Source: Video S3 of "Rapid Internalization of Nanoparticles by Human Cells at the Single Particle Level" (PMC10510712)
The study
The authors add fluorescent carboxylated polystyrene nanoparticles (40, 100 or 200 nm), coated with serum biomolecules, to live cultured human cells and follow single particles at the outer cell membrane by confocal microscopy at 37 °C. The particles stay in the medium during imaging.

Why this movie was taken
It is one of three example movies from the slower, three-plane experiments, in human embryonic kidney (HEK) cells. Red is CellMask Orange, a membrane dye that marks the outer membrane and also membrane pieces inside cells, such as vesicles; cyan is yellow-green nanoparticles. The white arrow should mark the particle of interest. Particle size is not stated for this movie, nor whether one plane or a projection is shown. Single panel; printed clock from 0 to 182.88 s, 13 frames, about 15 s apart. Scale bar 5 µm.

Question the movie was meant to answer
Where is the particle relative to the outer cell membrane, and does this change over time?

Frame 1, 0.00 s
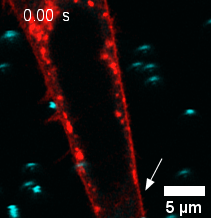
A living HEK cell meets serum-coated nanoparticles at its plasma membrane, a fluid lipid bilayer backed by cortical actin. The adsorbed serum biomolecules give each particle the surface the cell actually contacts. In cells generally, a particle may touch and leave, stay bound and drift with the membrane, or be wrapped and pulled inside by endocytosis. Following its position against the CellMask-labelled membrane should help separate these outcomes.

At the start, the elongated cell has a continuous labelled border, with thin spikes, probably filopodia or retraction fibres, along one flank. Bright CellMask puncta crowd the cytoplasm just beneath, consistent with endosomes carrying internalised dye, so the cell was probably already taking up membrane. The large unlabelled interior is probably mostly nucleus, which leaves only a narrow rim of cytoplasm.

One particle sits against the spiked flank, between two protrusions, outside or at the membrane; a single image cannot show whether it is bound. A fainter signal overlaps the same border farther along and may lie above or below the focal plane. Many others lie off the cell, perhaps on the coverslip, their smeared shapes suggesting defocus. No particle is visible at the arrow tip, beside the opposite membrane. The edge of one does lie on that same membrane about 3 µm farther along, where the cell leaves the field, so the particle of interest may be there, out of focus, or still in the medium.

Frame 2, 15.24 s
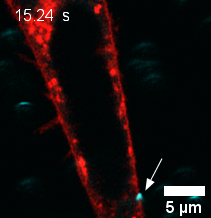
The HEK cell now has a nanoparticle at its plasma membrane just below the arrow tip, overlapping the CellMask line, so this is very probably the particle of interest. A freely diffusing particle of this size class can cross many micrometres in 15 s, so it could have arrived from the medium between frames. It could also be the particle glimpsed on this membrane at the edge of the field, about 2.6 µm away, which is now gone from there; that would mean it was already on the cell and slid along it. Contact, probably through its serum coat, is plausible, but one image cannot distinguish binding from a passing touch, and nothing yet shows wrapping or entry.

Many off-cell particles have dimmed together while keeping their places, which supports attachment to the coverslip and suggests that focus has shifted. The arrowed particle could therefore also have been nearby, out of focus. Likewise, the particle missing from the spiked flank may have detached or left focus; its loss is not evidence of uptake. The CellMask puncta and spikes are rearranged, probably through both vesicle traffic or protrusion dynamics and the changed focus.

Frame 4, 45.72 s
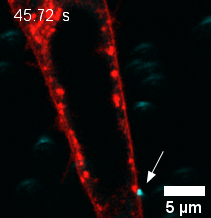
The HEK cell is now holding the nanoparticle at its surface, so binding has become much more likely than a passing touch. Over 30 s and three successive frames, the particle stays on the CellMask line or its outer edge, moving roughly 1 µm along it and then about half that distance back. Other particles in the medium appear for a single frame and are gone in the next, as expected for free diffusion. This slow back-and-forth motion fits a particle whose serum coat is attached to mobile membrane molecules, perhaps slowed by several attachments or by cortical actin.

A bright CellMask punctum now lies just inside the membrane beside the particle. It may be a passing endosome or local membrane folding; the particle remains on its outer side, its centre about 0.35 µm outside the middle of the line, so there is no sign of entry.

The coverslip-bound particles hold their position and brightness, so focus seems steadier. Much of the puncta rearrangement is therefore probably real vesicle traffic, although one large punctum along the same flank barely moves.

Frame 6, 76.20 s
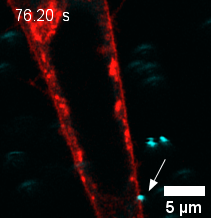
The HEK cell still holds the nanoparticle at its surface, and its motion remains that of a membrane-bound particle rather than a free one. The particle slid about 1 µm along the membrane in the first 15 s, then about 0.4 µm back, never visibly leaving the CellMask line. The four steps so far suggest diffusion of very roughly 0.02 µm²/s along the membrane, hundreds of times slower than expected in medium, as if its serum coat were tethered to mobile membrane components. Nearby particles again show the contrast: bright ones appear beside the cell for one frame and are gone in the next.

The CellMask punctum that lay beneath the particle was gone 15 s later while the particle stayed outside, so it was probably a passing endosome rather than a forming uptake site. Puncta along this flank keep regrouping, consistent with continuing vesicle traffic. The particle now overlaps the membrane and its outer edge; any small inward shift, such as early wrapping, would be below optical resolution, and there is no visible entry.

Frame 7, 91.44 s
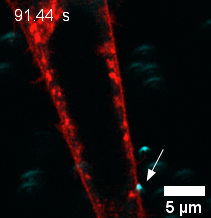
The HEK cell keeps the nanoparticle on its outer face while letting it travel along the membrane. The particle moved about 1.3 µm toward the cell's broader end in 15 s, its longest step so far, yet still sits on the CellMask line, slightly to its outer side. Including this step, diffusion along the membrane comes to about 0.03 µm²/s, still far slower than free motion in medium. The serum coat is probably held by mobile membrane components with little anchoring to cortical actin. Actin-driven flow could produce this speed: a virus particle drifting on a filopodium averaged 0.08 µm/s (PMC2777510). The earlier reversals still favour random motion. Brief release and rebinding between frames, or exchange with another particle, cannot be excluded.

A CellMask punctum again lies inside the membrane, but over a micrometre away, so nothing links it to uptake. The cell also shows a thin protrusion farther along this flank, probably a filopodium, pointing toward another particle without clear contact.

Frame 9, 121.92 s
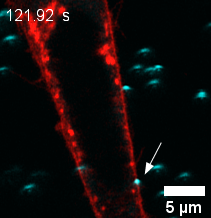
The HEK cell keeps the nanoparticle bound to its plasma membrane, and its lateral travel is uneven. The particle moves about 0.9 µm farther toward the broader end, then only 0.2 µm back over the next 15 s. The advance completes three successive steps the same way, about 2.6 µm in 46 s, so actin-driven drift becomes a fairer rival to a random walk. Transient confinement by cortical actin or an extra serum-coat attachment could explain the near-stop.

In both frames the particle sits nearly centred on the CellMask line. Early wrapping might do this, but it was equally centred at 15 s, and focus has changed again, since the coverslip-attached particles sharpened together at 107 s. The nearest CellMask puncta lie over a micrometre away, so there is still no sign of entry.

A second particle now touches the outer membrane on the same flank, too new to call bound. Near the filopodium only a dim blur remained at 107 s and nothing at 122 s, so lasting capture there is unlikely. Another particle, first seen off this flank at 91 s, has kept its place for three frames and has probably stuck to the coverslip. The faint particle at the opposite border stays put and sharpens with those on the coverslip, so it probably lies beneath the cell. Other CellMask puncta keep regrouping, probably through continued vesicle traffic plus refocusing.

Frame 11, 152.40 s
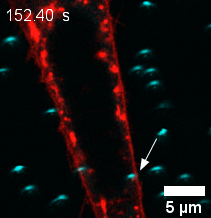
The HEK cell may now be taking the nanoparticle in: for the first time it lies on the cytoplasmic side of the CellMask line, about 0.5 µm inside at 137 s and 0.6 µm at 152 s. The membrane itself barely moves, so the particle has shifted relative to it. In both frames a short spur of CellMask signal, absent at 107 and 122 s, runs inward from the line for about half a micrometre and meets the particle's lower edge. The particles on the coverslip give almost no signal in the CellMask channel, so this is real membrane label.

Such a spur is what an invagination or neck drawn in with the particle would look like, and endocytosis after about two minutes at the surface is plausible. It could also be a chance membrane fold or a small tubule, and no ring around the particle is resolved. Alternatively, the particle could still be outside, having slid above or below the curved cell edge; its broadened shape, resembling the coverslip particles, keeps this possible.

The second flank particle was gone within 15 s, as was a clump touching the membrane at 137 s, so contact alone does not ensure capture. CellMask puncta continue regrouping, consistent with vesicle traffic.

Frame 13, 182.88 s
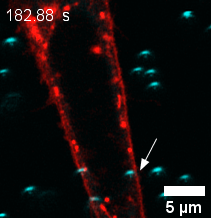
The HEK cell has probably internalised the nanoparticle. It has now lain about 0.4–0.7 µm inside the CellMask line in four successive frames, with no return to the outer face. The CellMask spur that joined it to the membrane is weaker at 168 s and no longer visible at 183 s, while the particle stays inside. That order would fit an invagination that pinched off, although a fold that merely moved or left focus would look the same.

The last two steps were only about 0.2–0.3 µm, against steps of 0.2–1.3 µm on the membrane. A newly formed vesicle held in cortical actin, without sustained motor-driven transport, could behave this way, but two short steps are weak evidence, since the surface-bound particle also paused once.

No CellMask ring surrounds the particle and the larger puncta stay away from it, so nothing shows that it has joined a bright endosome. Its shape now closely resembles the coverslip particles, so being trapped beneath the cell, still outside, remains possible; depth information would be needed to decide.

On the opposite flank, two bright particles touched the membrane at 168 s, but neither remained there at 183 s. A faint one at that border farther along is new. The CellMask puncta keep regrouping, consistent with ongoing vesicle traffic.

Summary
The HEK cell's plasma membrane acts as a fluid surface that can hold serum-coated nanoparticles long enough for uptake. No particle was at the arrow at 0 s, though the edge of one lay on the same membrane at the border of the field; one was at the membrane by 15 s. Until 122 s it stayed on the CellMask line or its outer edge, moving along it in steps of 0.2–1.3 µm. This is far slower than free diffusion, so the particle was probably bound through its coat to mobile membrane components. From 137 to 183 s it lay about 0.4–0.7 µm inside the line. A short CellMask spur ran inward from the membrane to the particle at 137 and 152 s, weakened at 168 s and was gone at 183 s, as an invagination that pinched off might do. Uptake by endocytosis is the likely reading, though no vesicle around the particle was resolved. Other particles touched the cell and were gone within one frame. CellMask puncta regrouped throughout, consistent with vesicle traffic, but none visibly joined the particle.

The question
The particle's position relative to the membrane does change: centred on the line (15 s), up to about 0.4 µm outside its middle (30–91 s), centred again (107–122 s), then on the cytoplasmic side (137–183 s). The movie answers the question partly. The change of side is clear and sustained, exceeding in all four frames the 240 nm separation that the study uses to call a particle internalised, and the membrane shifts by only about 0.1 µm. The spur adds support. Yet a particle that slid under the cell edge would look similar, and its final shape matches the coverslip particles. I consider entry likely, but a depth series or a dye that quenches only outside particles would be needed.

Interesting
1. The particle probably changed depth as it moved inward. From 122 to 183 s the coverslip particles brightened by about a third or more, so focus crept toward them, yet this particle went from compact to arc-shaped like them. It may have entered near the cell base or slipped beneath it. I am moderately sure of the depth change, not its cause. Fast z-stacks with an extracellular quencher would separate these.

2. The inward CellMask spur may be an uptake intermediate. Polystyrene particles have been reported to enter cells by dynamin-dependent uptake within seconds (PMC3637372), so a neck seen in two or three frames over 15–30 s would be slow. Confidence is low to moderate, given one faint structure near the resolution limit. Faster imaging with labelled dynamin or clathrin could test it.

3. The particle travelled about 2 µm net toward the broader end between 15 and 107 s, while coverslip particles shifted by under 1 µm the other way, partly with focus. Viruses on cell surfaces combine diffusion, actin-driven drift and confinement (PMC2777510), so cortical flow may contribute here. Confidence is low, given one track with reversals. Many drift-corrected tracks, with labelled actin and myosin inhibition, would test it.

4. Capture seems selective: several touching particles left within 15 s, while this one stayed. Local receptors or differences in particle coats might decide this. I am fairly sure of the contrast, unsure of its cause, and some apparent contacts may be overlaps in depth. Faster imaging with varied coats or receptor blocking could test it.

